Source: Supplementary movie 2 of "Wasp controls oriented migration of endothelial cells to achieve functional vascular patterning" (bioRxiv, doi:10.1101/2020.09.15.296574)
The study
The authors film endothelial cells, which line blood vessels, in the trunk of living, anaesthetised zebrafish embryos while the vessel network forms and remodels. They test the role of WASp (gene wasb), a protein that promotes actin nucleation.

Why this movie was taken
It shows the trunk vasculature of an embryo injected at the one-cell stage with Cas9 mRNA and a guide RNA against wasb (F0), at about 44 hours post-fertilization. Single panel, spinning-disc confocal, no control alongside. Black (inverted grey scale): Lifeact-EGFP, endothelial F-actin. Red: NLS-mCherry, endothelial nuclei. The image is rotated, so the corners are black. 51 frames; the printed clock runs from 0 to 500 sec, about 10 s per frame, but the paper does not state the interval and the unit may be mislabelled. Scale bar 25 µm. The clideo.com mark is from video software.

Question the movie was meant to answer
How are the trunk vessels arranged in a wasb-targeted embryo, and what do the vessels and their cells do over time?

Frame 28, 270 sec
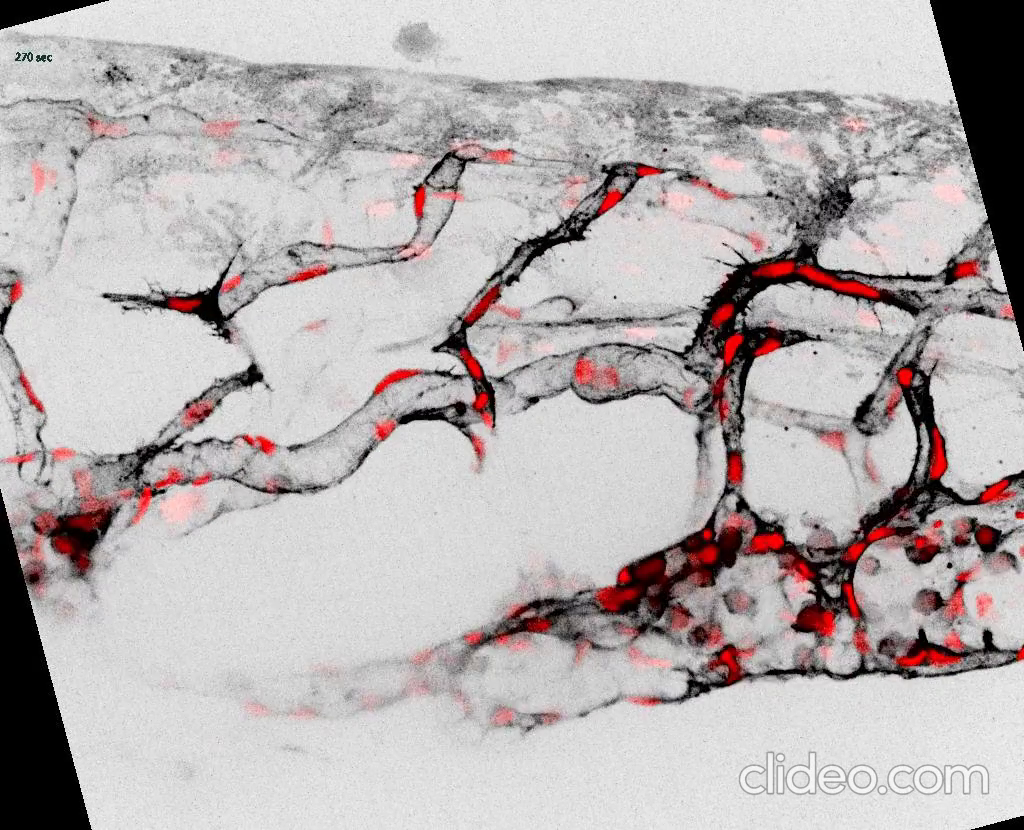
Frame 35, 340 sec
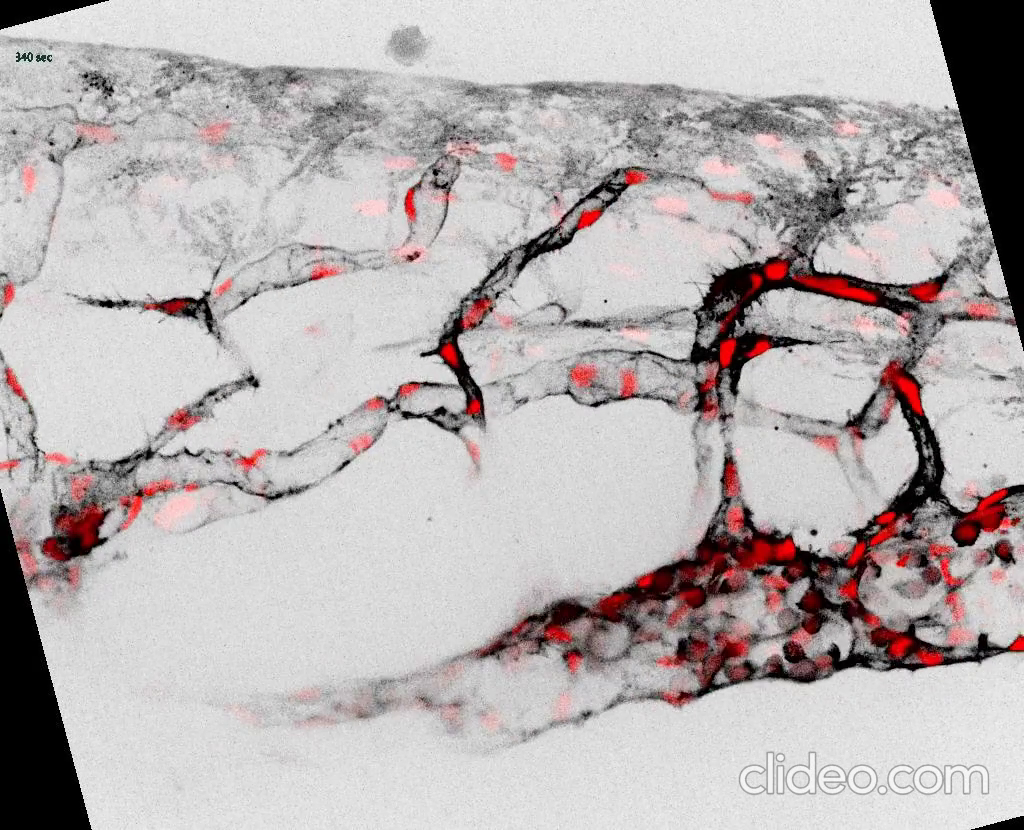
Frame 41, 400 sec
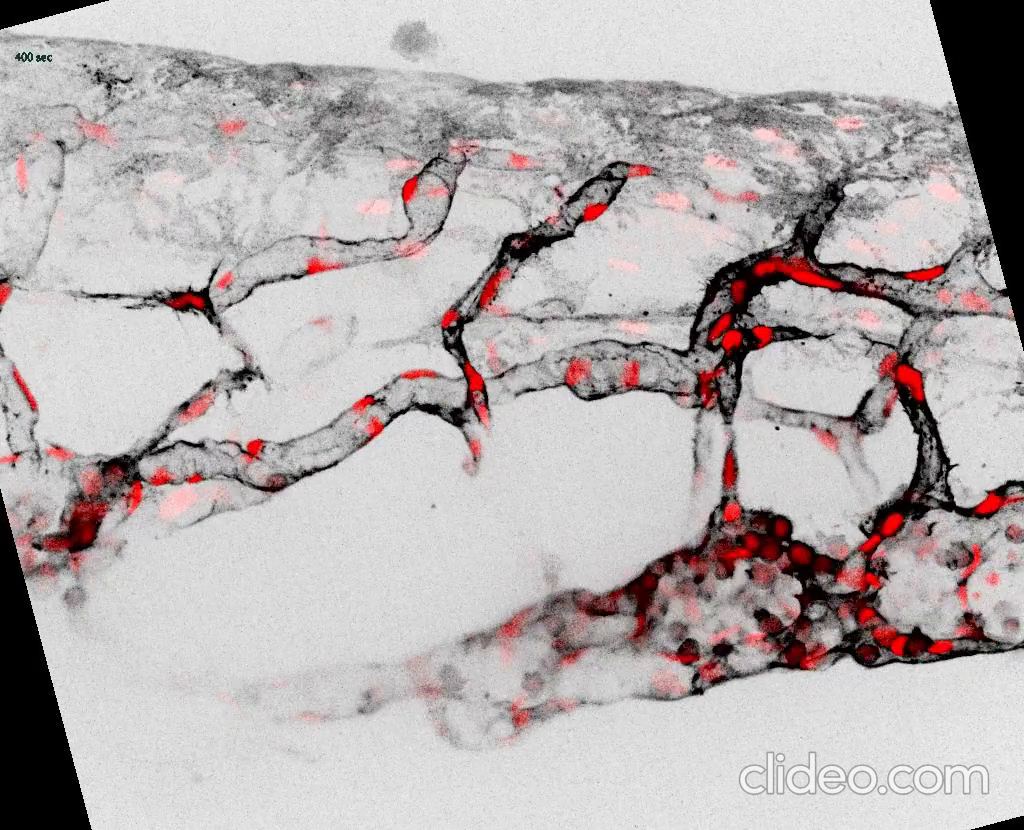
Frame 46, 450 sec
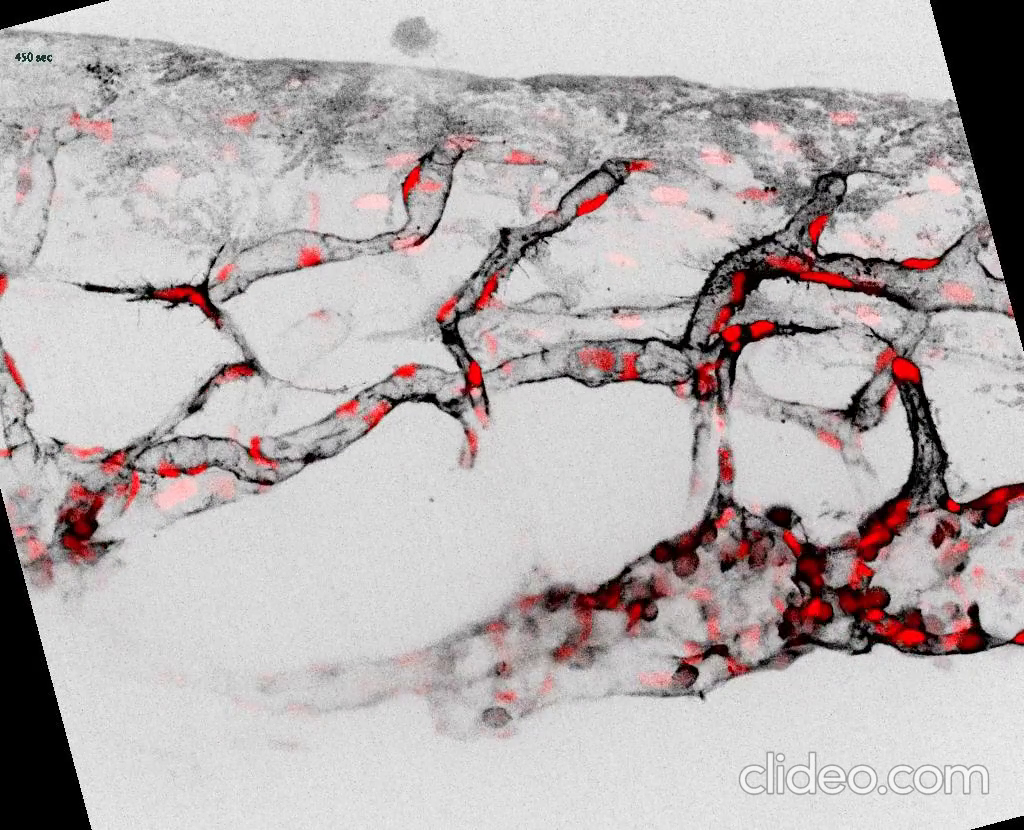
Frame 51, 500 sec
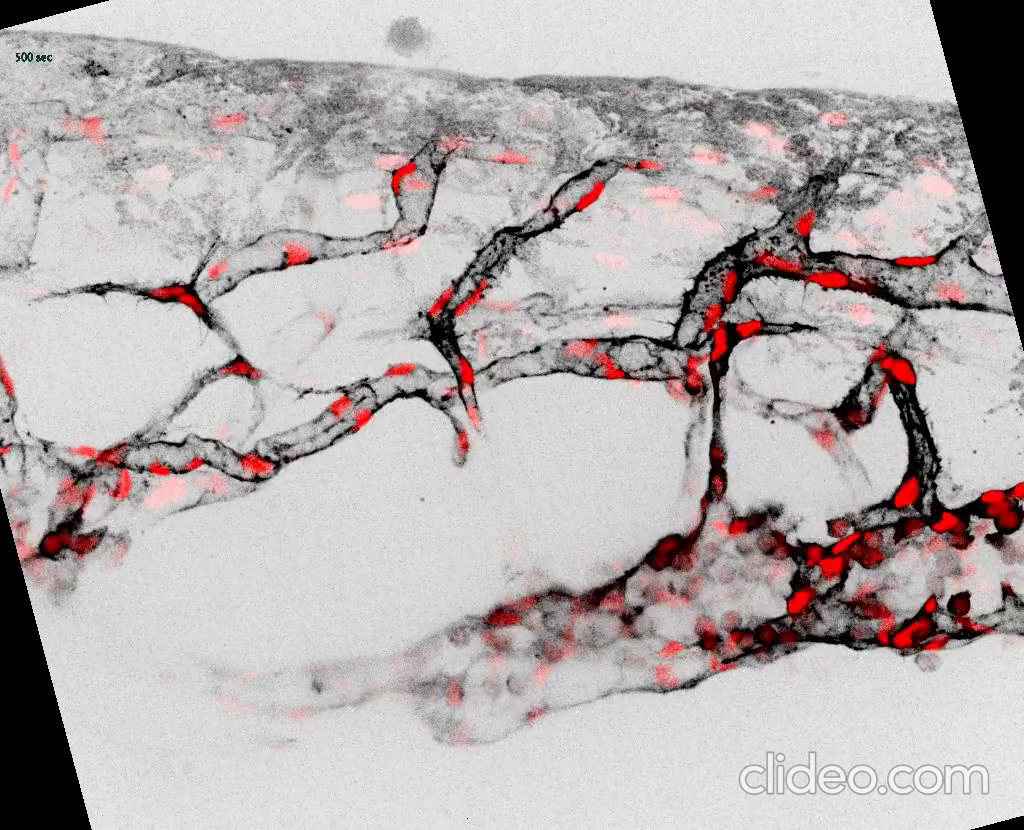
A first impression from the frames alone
A long curved actin-rich process appears and is lost while a cell at its base divides. Seen: by frame 38 the pale dorsal branch carries a dense extended process. At frame 39 it ends in a curved, sickle-like, Lifeact-dense tip that seems to hold some mCherry, while mCherry is also spread through the cell at the bend. By frame 41 the sickle is gone, a shorter spiky branch remains, and compact nuclei are back at the bend. Known: NLS-mCherry spreads through the cytoplasm once the nuclear envelope breaks down, so it briefly acts as a cell fill. Inference: bend and process may be one dividing cell that kept a long protrusion in early mitosis and then pulled it back or gave it to one daughter. The notes describe the branch condensing, but not this outline or its timing against the division. A separate cell crossing the branch would look similar.

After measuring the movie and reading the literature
Dividing vessel cell's side-branch strand briefly swells
In one event, while a vessel-lining cell divides at a bend, a thin strand already present on the side branch thickens for three frames into a curved actin-rich process and then thins again, perhaps because the dividing cell keeps and fills an old extension.

The first reader saw a curved actin-rich process appear on the dorsal branch of a bent vessel while a cell at its base divided. This rests on one event, and the decisive test, an unbroken mCherry fill from bend to tip, did not come out in its favour: at frame 39 the tip is weakly red but the shaft is hardly red.

What is seen is clear. The distal process covers 178, 397 and 183 dark pixels in frames 38-40, and never more than 140 in the other 48 frames. In the same frames a nucleus at the bend loses its edge, becomes diffuse and returns as two masses. The process is not new: a strand leaves the branch there in frames 10-23, and a faint one follows the same path in 35-37 and 42-44. So an existing strand swells to about 2.4 um and thins.

Does it belong to the dividing cell? The nuclear marker spreads through a cell once its nuclear envelope opens, and the tip is weakly red in 38-40 (2.7, 7.2, 5.1; 0-1.5 before). But it is red again at 43-44, from a small speck at the strand's end (13.1, 4.1). The link to the bend is weakest at the peak, and the shaft darkens at frame 37, before the nucleus disperses. A large dark-red area at the bend in 33-34 comes with no sickle; I could not settle whether it is a division.

One further case helps. In frames 11-13 a cell in the diagonal vessel divides while keeping a long thin process, which turns dimly red at frame 11. Control movie 1 shows one rounding cell with a thin dark stalk. No sickle is visible in the viewed frames of the other three movies. I therefore put a kept, filled extension at about 50%, a crossing cell at 25% and a neighbouring endothelial cell at 20%. Mechanism, inheritance and any role of wasb are untested.

The source paper counts divisions and shows filled dividing cells in Figs. 1A and 3A, but the text searched, Fig. 2 and supplementary pages 1, 3 and 6 do not show this. Endothelial cells keeping processes through mitosis are already published (PMC7619237; PMC4610218). What is left as new is one Lifeact-dense swelling, where earlier work found little F-actin in long retained processes. The interval is unstated; division over three frames suggests about 10 min per frame rather than 10 s (inference).

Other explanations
1. A separate fli1+ motile or skin-layer cell crossing the branch: about 25%. For: smooth outline, tip redder than shaft, weak link at 39, red speck left at 43-44. Against: it lies exactly on the old strand's path, tapers into it at 38 and 40, has no visible nucleus and matches the mitotic frames.
2. A second endothelial cell that owns the dorsal branch contracts or fills while its neighbour divides: about 20%. For: darkening starts at 37, pale zone at the branch base. Against: mCherry rises in the tip during mitosis.
3. Display, focus or compression artefact: about 5% for the process itself (neighbours do not change), higher for the very weak mCherry.

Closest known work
PMC7619237 (opened at passages), nearest: elongated zebrafish endothelial tip cells divide 'isomorphically', keeping membrane processes and active filopodia. Same: a long process kept through endothelial mitosis. Differs: F-actin is absent there from elongated unretracted processes; here the process is Lifeact-dense and swells. 
PMC4610218 (opened at passages): tip cells in the zebrafish trunk round up while front filopodial dynamics hardly change. Same: protrusions persist. Differs: no swelling described in the passages read.
PMC7423972 (not opened, listed): review of mitotic rounding and pressure.
Left as new: only the transient Lifeact-dense swelling of an old strand, in one event.

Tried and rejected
Repeated frames, global change or GFP bleed-through: rejected. De novo appearance: rejected. mCherry only during mitosis: rejected by the speck at 43-44. Continuous one-cell fill at 39: not found. Automatic dark-and-red detector for all divisions: too unspecific to give a count. DLAV process in movie 1: darkens after the division, uninformative. Effect of wasb: cannot be claimed. Literature searches: 4.

